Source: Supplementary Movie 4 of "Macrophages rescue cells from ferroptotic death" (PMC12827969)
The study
The authors induce ferroptosis, an iron-dependent cell death driven by lipid peroxidation, in human cell lines with a 1 h pretreatment, usually the GPX4 inhibitor RSL3. They wash the cells, add macrophages, and ask what the macrophages do to the cells' fate.

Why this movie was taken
It is the control co-culture, to be compared with RSL3-treated cultures and with cultures without macrophages. BeWo cells (human choriocarcinoma line) had no RSL3 and are unlabelled, seen only in the grey transmitted-light image. Macrophages were labelled with a CellTrace red dye before being added, so red marks macrophages and reports no activity. The movie's caption does not say whether they derive from THP-1 cells or blood monocytes; THP-1-derived is likely. Single panel, IncuCyte live-cell imaging; time 0 is macrophage addition. The printed clock runs from 0 h to 1 d 1 h 30 min. Field 1.75 x 1.29 mm; scale bar 400 µm. The interval between images is not stated.

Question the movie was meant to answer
How do macrophages and untreated BeWo cells behave over about a day together, and how are the macrophages distributed relative to the BeWo cells?

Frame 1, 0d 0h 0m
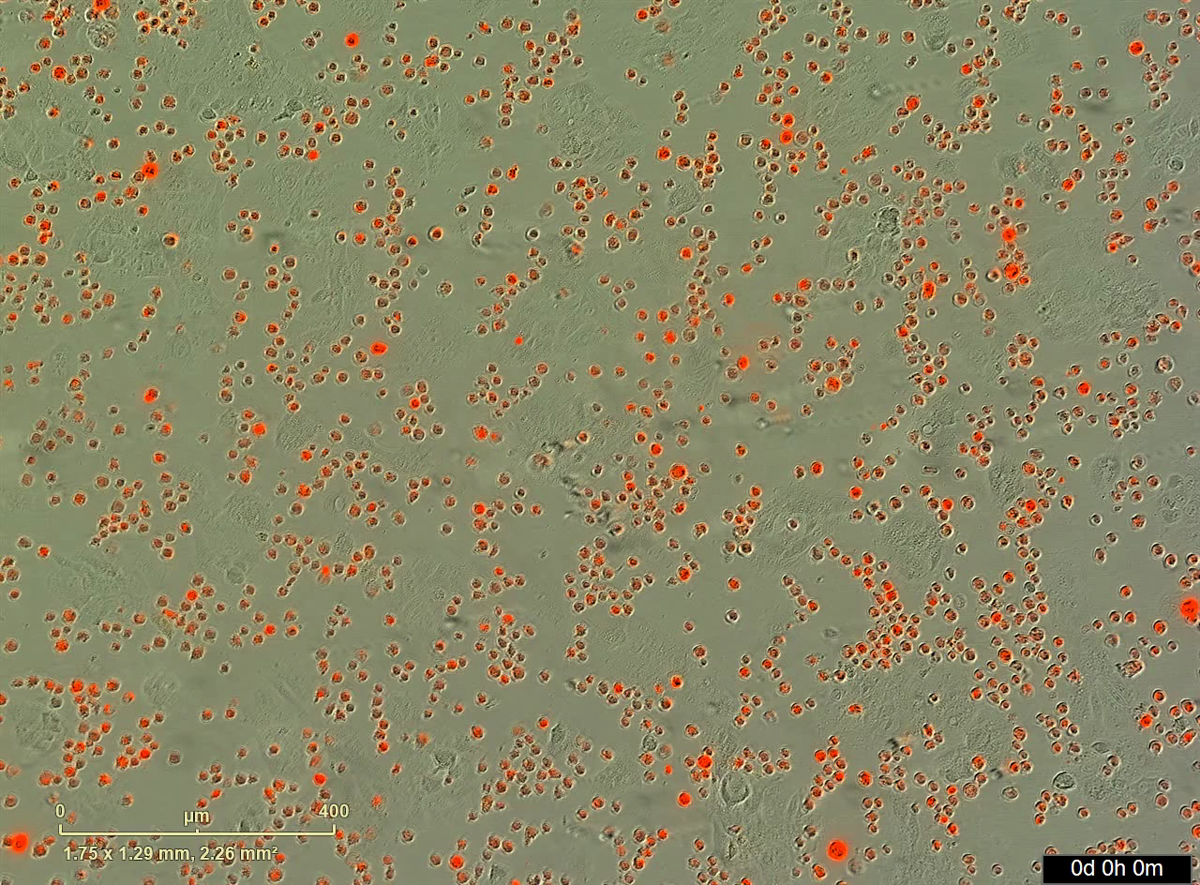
This co-culture pairs BeWo cells, an epithelial line derived from placental trophoblast, with macrophages that can crawl, probe neighbouring surfaces and engulf dying cells or debris. BeWo cells normally grow as cohesive, adherent islands that enlarge by division and spreading. Without RSL3, their GPX4 should keep detoxifying lipid peroxides, so this control asks how macrophages settle around and affect target cells that have not been pushed toward ferroptosis.

The macrophages have only just landed and have probably not yet built firm adhesions: nearly all CellTrace-labelled cells are round, mostly about 15–18 µm across, with no obvious protrusions. They lie singly, in short chains and in loose clusters, over both the granular BeWo patches and the smoother ground between them. That pattern most likely reflects settling and cell-to-cell sticking, since there has been no time for migration toward a target. Differences in brightness probably reflect dye loading, cell size or overlapping cells, not activation.

The BeWo cells form thin, flat, textured patches with indistinct borders, and widespread swelling or detachment is not evident. The smooth ground may be open substrate or very thin BeWo cells; with the round macrophages in best focus, this frame cannot separate the two. It therefore sets the baseline: a spread epithelium beneath scattered, still-rounded macrophages.

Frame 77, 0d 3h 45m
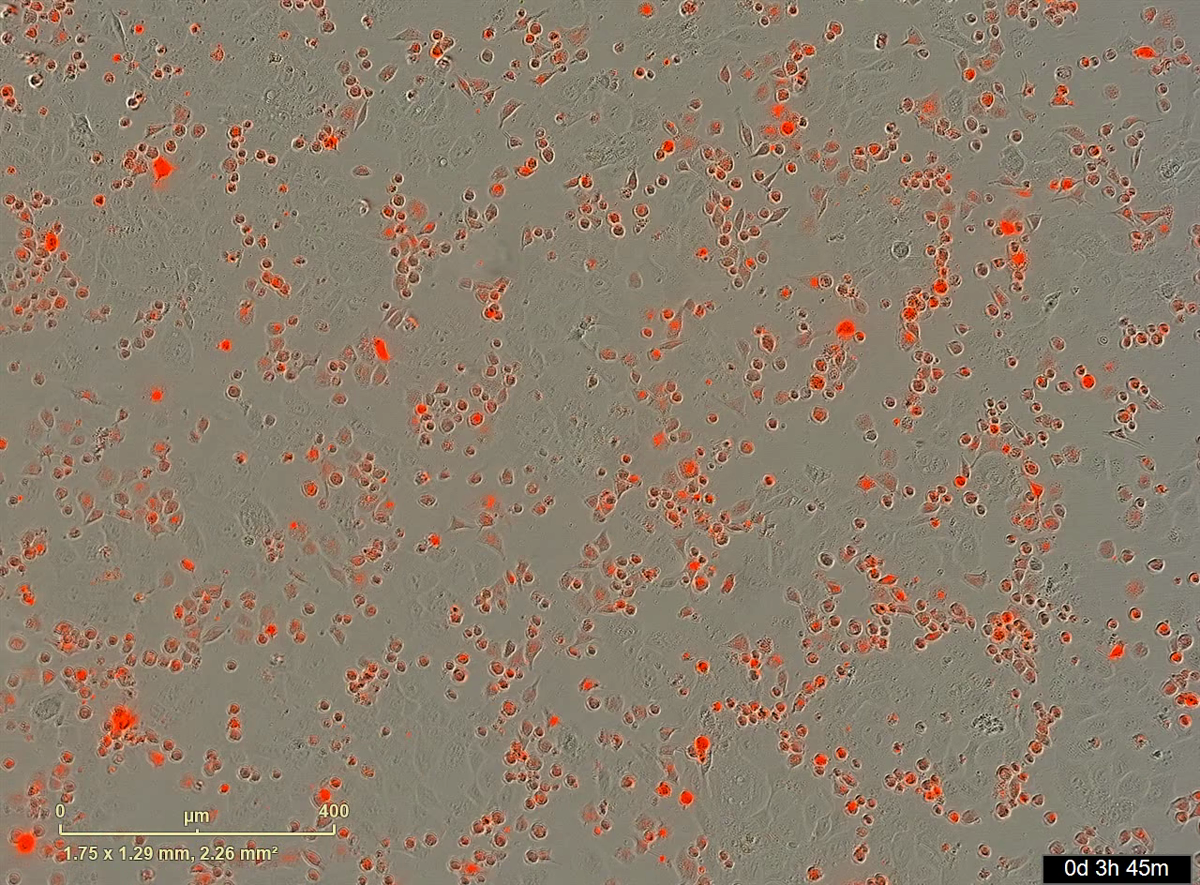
The macrophages are turning from settled, rounded cells into attached ones. A growing minority have flattened into spindle, triangular or fan-like shapes with short processes, and their CellTrace signal looks fainter and broader where the dyed cell body has thinned. The first flattened cells are visible by 45 min, and more by 2–3 h. Integrin adhesions and actin-driven protrusion probably drive this spreading, which can happen on culture plastic without any distress signal from the BeWo cells.

Many macrophages remain round, especially in chains and clusters, perhaps because contact with neighbours or an underlying BeWo surface limits their footing. The main chains stay roughly where they formed, so local shape change and short-range rearrangement outweigh directed migration so far.

Most BeWo cells stay flat, and several show clear nuclei and margins, with no widespread ballooning or detachment. Sharper focus may account for some of that clarity. Isolated damage has begun, however: in the lower right, one thick BeWo patch has condensed into coarse dark granules about 40 µm across, with no macrophage touching it, so at least one cell is probably dying without RSL3. Engulfment cannot be identified at this scale.

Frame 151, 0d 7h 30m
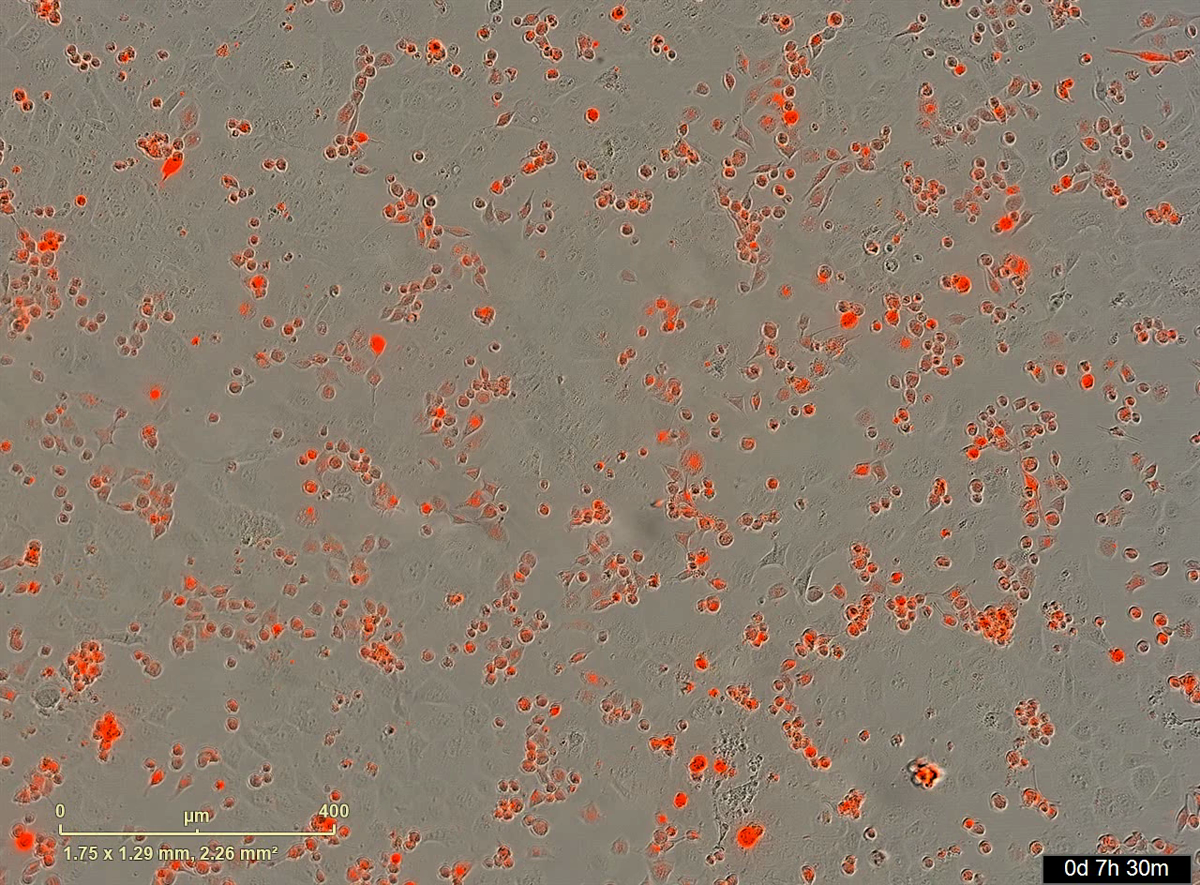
The macrophages are now gathering: several loose chains have shortened into compact clumps, leaving wider gaps, while others persist as strings. The labelled cells and groups that stand apart from one another have fallen from about 660 at 0 h to about 370. In the lower right, one string has shortened and a loose group at its end has tightened into a dense knot. The clumps form near existing groups, so short crawls and cell-to-cell adhesion probably pull them together, with no clear chemotactic stream. Stacking can make clustered CellTrace look brighter. Spreading continues elsewhere, with more spindle-shaped cells. One clump abruptly became a refractile ball between 6 h 45 min and 7 h 30 min, probably by contracting and partly lifting off.

The BeWo layer stays mostly flat, and flat, nucleated cells fill many of the macrophage-free areas, so these clearings are often BeWo surface. Near the bottom, a broad flat area with visible nuclei broke down between 5 h 15 min and 6 h into a ring of coarse granules more than 100 µm across, and it was condensing by 7 h 30 min. It may be one large, multinucleate BeWo cell or a small group, retracting and blebbing as it dies spontaneously; without a death marker, that is a guess, as is clearance by the macrophages beside it.

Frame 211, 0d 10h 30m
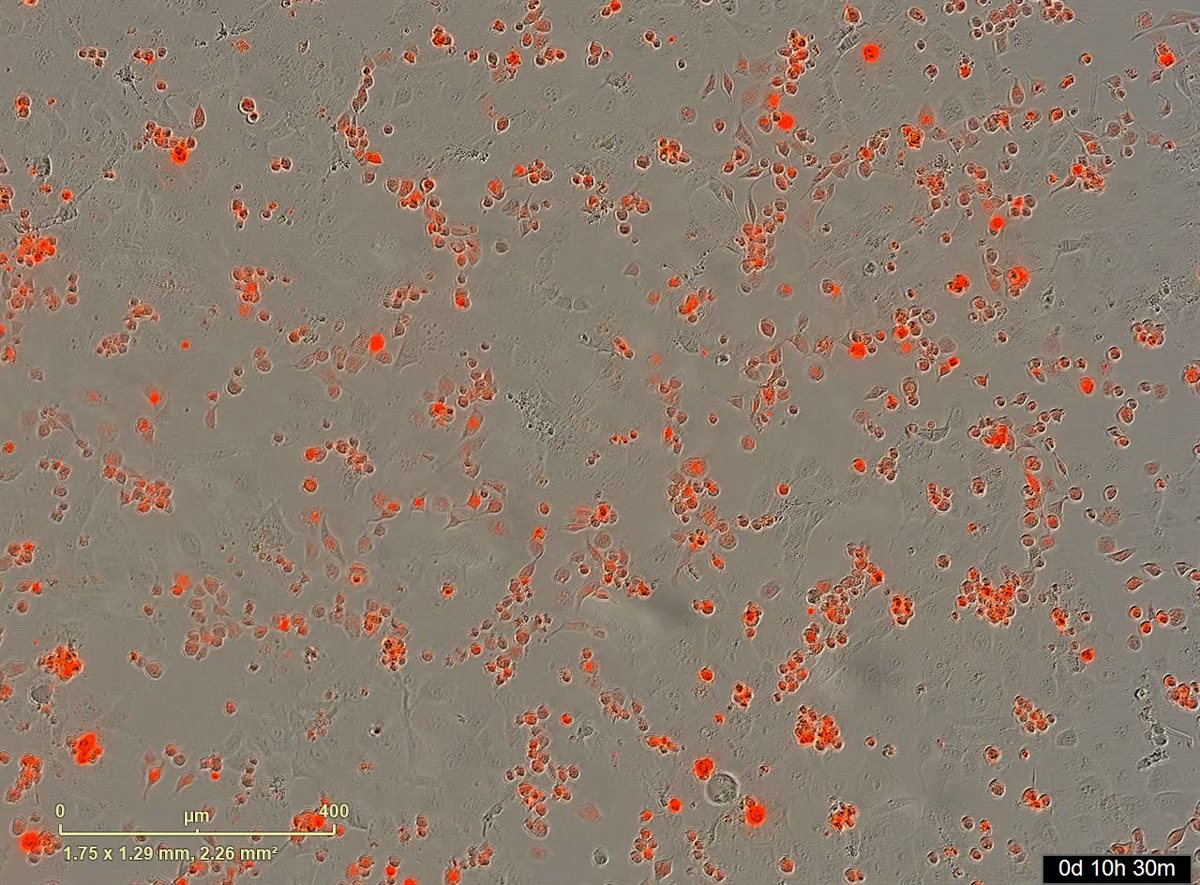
The macrophages keep consolidating, and their attachment to one another looks at least as strong as their grip below. A short string in the lower right tightened into a knot by 9 h. The refractile clump nearby loosened, then left its spot after 9 h 45 min just as that knot roughly doubled in area, so the two probably merged; the clump would have crossed about 160 µm in 45 min, more like rolling or drifting than crawling. Other strings persist or have lengthened.

A small number of BeWo cells are probably dying without RSL3. The granular patch near the bottom gave way to a translucent sphere by 9 h, now about 45 µm wide. It could be a ballooned cell whose membrane has failed, and it persists beside macrophages without visible engulfment. Another BeWo cell retracted into a wrinkled form by 10 h 30 min, and granular patches have appeared elsewhere, including mid-field. Retraction need not be terminal: neighbouring BeWo cells at lower right contracted into thick strands at about 8 h 15 min and had largely flattened again by 10 h 30 min. Culture turnover or macrophage influence could explain the damage; shape alone cannot show ferroptosis. Most of the BeWo layer remains flat, with no macrophage stream toward these sites.

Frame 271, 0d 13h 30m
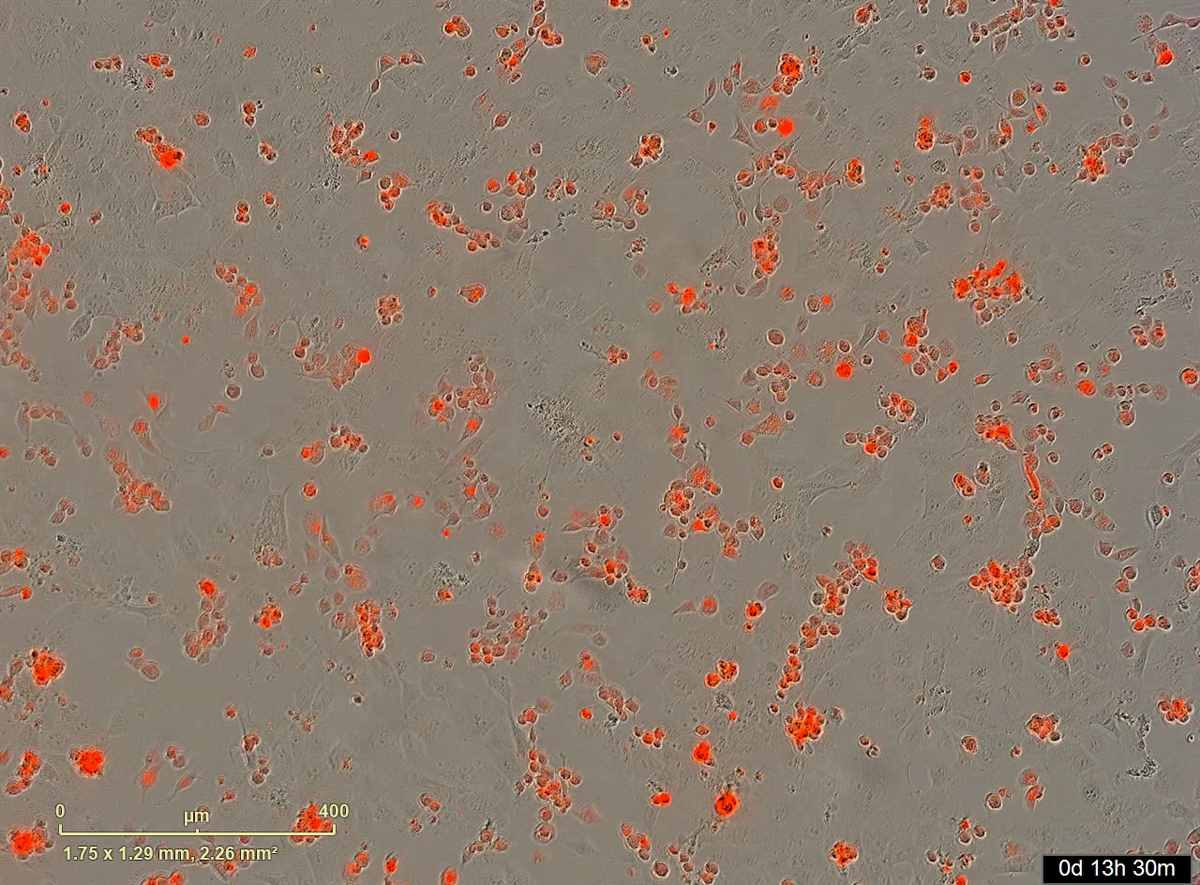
A few BeWo cells are finishing their breakdown while most of the layer stays flat and nucleated. The ballooned BeWo sphere collapsed to a crumpled remnant between 10 h 30 min and 12 h, consistent with a failing membrane. A macrophage clump beside it moved roughly 45 µm over the 3 h and now sits almost on that spot. It may be clearing debris, or it may have been pulled in as the sphere shrank; uptake is not resolved. The wrinkled BeWo cell was no longer visible as such by 12 h, and granular BeWo material next to its site then dwindled against a macrophage group, whereas the mid-field granular patch persists with few macrophages nearby, and a flat BeWo cell at lower right has turned granular by 13 h 30 min with no clump touching it. Recruitment to damaged sites is therefore patchy at best.

Macrophage clustering continues: in the upper right, separate bright groups joined into one broad aggregate by 13 h 30 min. In the lower right, a small clump rounded into a refractile ball at 11 h 15 min, then loosened by 12 h, so such contraction is reversible and need not mean death.

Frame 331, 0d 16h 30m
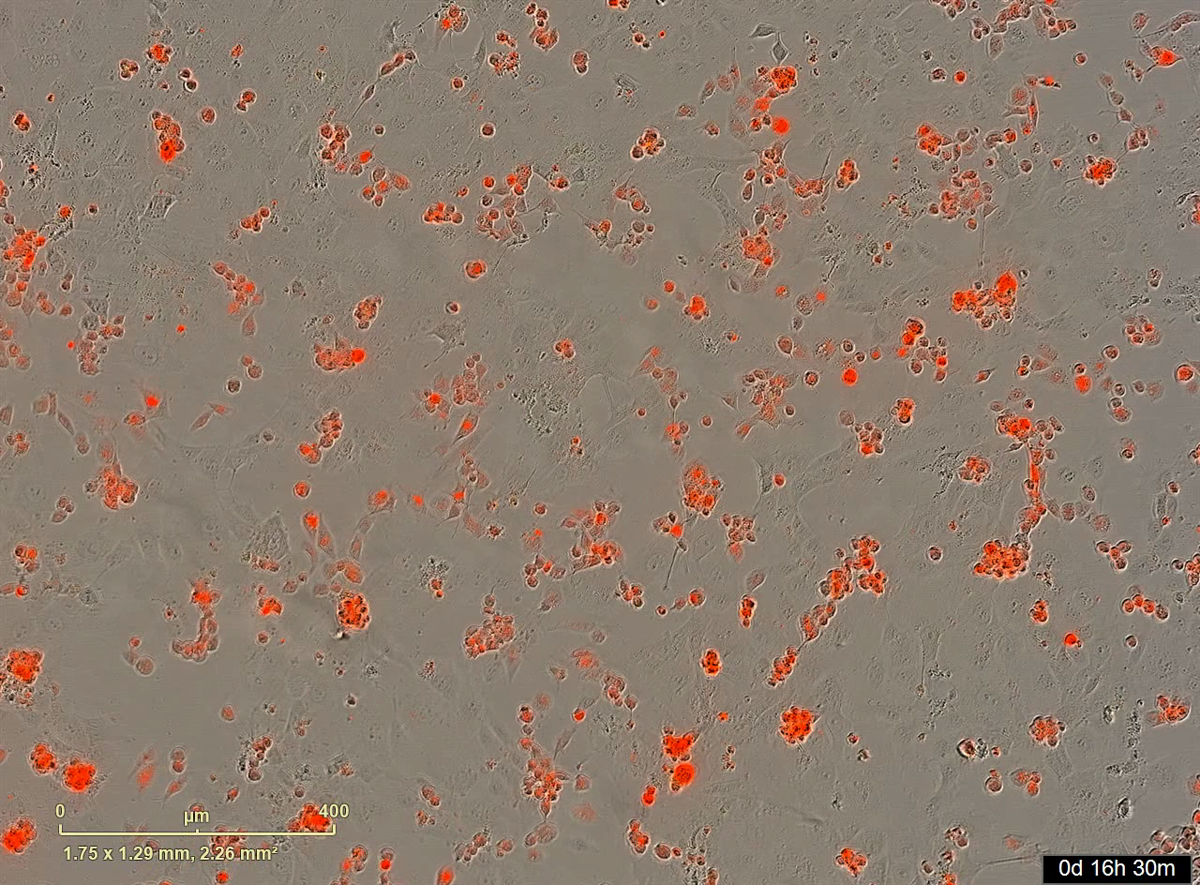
The macrophages keep condensing into tighter aggregates, and some do so abruptly. A bright clump low in the field moved about 55 µm between 13 h 30 min and 14 h 15 min to meet another group, and the two remained joined. Such a quick shift suggests a weakly anchored clump rolling or being pulled by its neighbours. Nearby, a separate cluster closed onto the upper end of a long string by 15 h. That string persists as tight knots linked by stretched cells, so cohesion is reshaping the groups without turning them all into balls.

Sporadic BeWo damage continues. One granular patch appeared between 14 h 15 min and 15 h, and drew back into a ragged, strand-edged remnant by 15 h 45 min, beside a macrophage clump that two groups had formed there by 14 h 15 min. The lower-right BeWo cell that was already granular at 13 h 30 min broke into scattered fragments with no clump touching it. Macrophage contact is therefore not consistently present at damaged sites; harm, clearance and coincidence all remain possible at the first. Most BeWo cells stay flat.

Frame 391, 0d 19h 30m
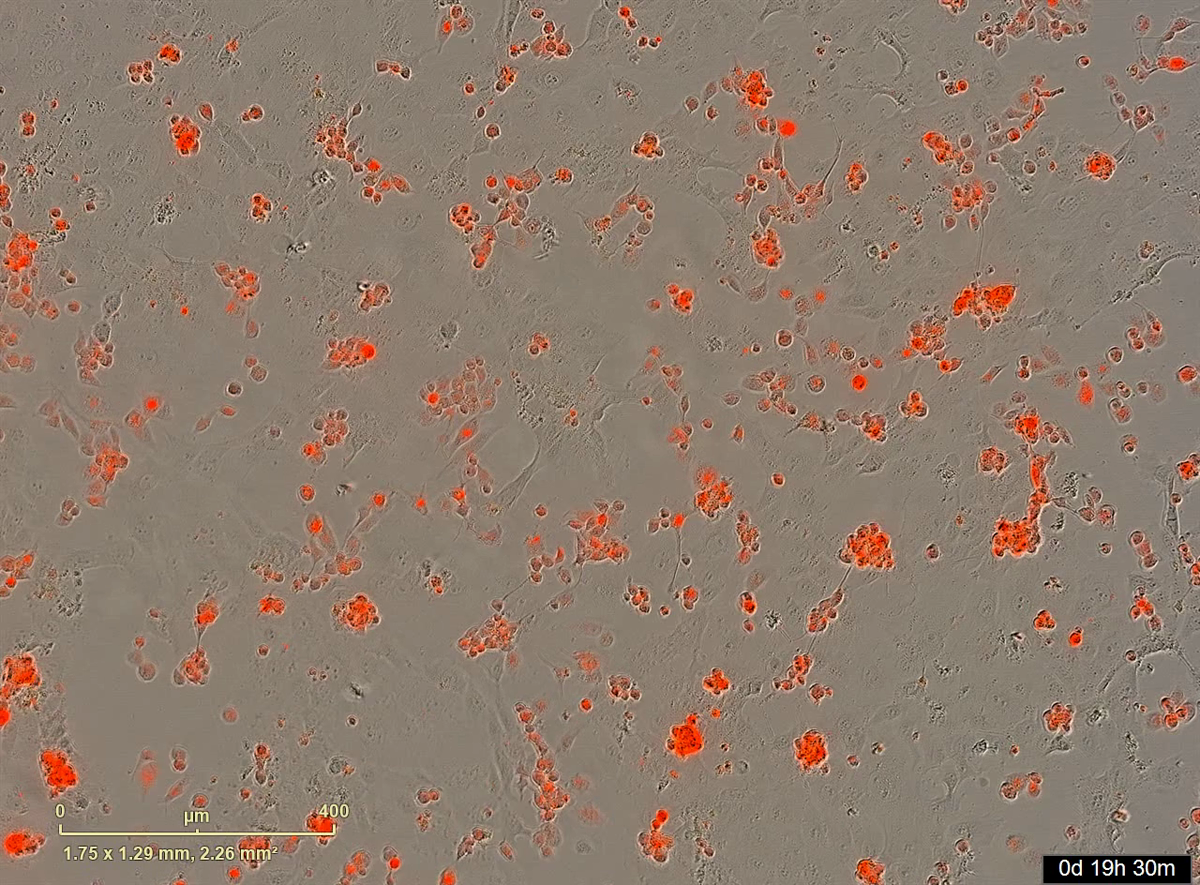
The macrophages' grip on one another is now turning a string into a rosette. In the lower right, the separate knots at the string's upper end drew into a single compact aggregate about 80 µm across by 18 h. The lower knots stayed nearly in place, so the connection to the rosette thinned to a fine strand roughly 50 µm long. That pattern suggests contraction against anchored cells, and the strand may be a stretched macrophage process or retraction fibre. The touching clumps low in the field rounded into a refractile ball by 18 h 45 min and looked more lobed by 19 h 30 min, and two clumps at lower left fused by about 17 h 15 min.

Sporadic BeWo breakdown continues without RSL3. Flat BeWo cells to the right of the vertical string shrank at 17 h 15 min and left a granular patch by 18 h, about 30 µm from the string. Another patch appeared by 18 h 45 min near the contracting string but not touching a clump, and compacted by 19 h 30 min. Macrophages did reach one site: above the rosette, a spread macrophage extended toward granular material that had appeared at 17 h 15 min and lay against it by 19 h 30 min, as probing or phagocytosis would require, though uptake is not resolved. At upper right, the free edge of a BeWo sheet has drawn back about 50 µm since 18 h. Most other BeWo cells remain flat, so damage is still local and inconsistently linked to macrophage contact.

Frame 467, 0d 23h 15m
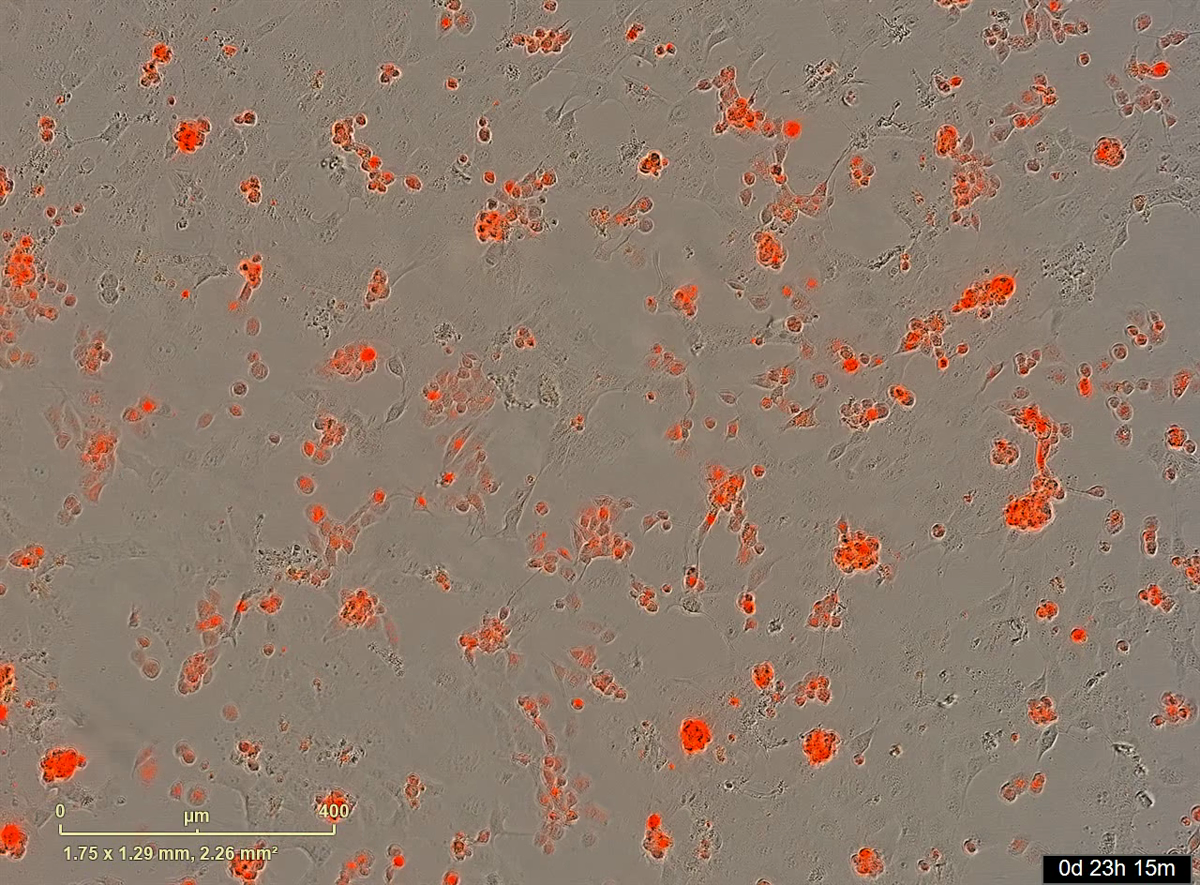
Macrophage cohesion continues, though not every group condenses. In the upper left-centre, two neighbouring clumps joined into one dense aggregate by 21 h. A low-field clump tightened into a ball about 50 µm across by 21 h 45 min and stayed that way. One brightly CellTrace-labelled cell near the centre moved roughly 45 µm into a neighbouring cluster and elongated, keeping a trailing process, so individual crawling also builds these groups. An upper cluster instead drew out into a looser chain. The rosette and the knot below it have not merged: the knot became more compact while their thin link persisted, so substrate adhesion probably balances the pull.

BeWo breakdown is now more widespread, and the layer is opening gaps. At upper right, the sheet's free edge drew back a further 75 µm or so and thickened, leaving bare substrate, and granular material formed just behind it. Nearby, a clear hole about 100 µm wide opened inside a flat BeWo area by 21 h 45 min, rimmed with granular remnants. Lost adhesion, contraction of surviving cells or death at the margin could each do this. Granular patches also appeared or enlarged near the pale mid-field group and between low-field clumps.

The patch beside the vertical string reached the string's macrophages by 20 h 15 min, then dwindled among them and was gone by 22 h 30 min. That favours clearance, although dispersal would look similar. Much of the layer remains flat, so culture ageing and macrophage effects both remain possible.

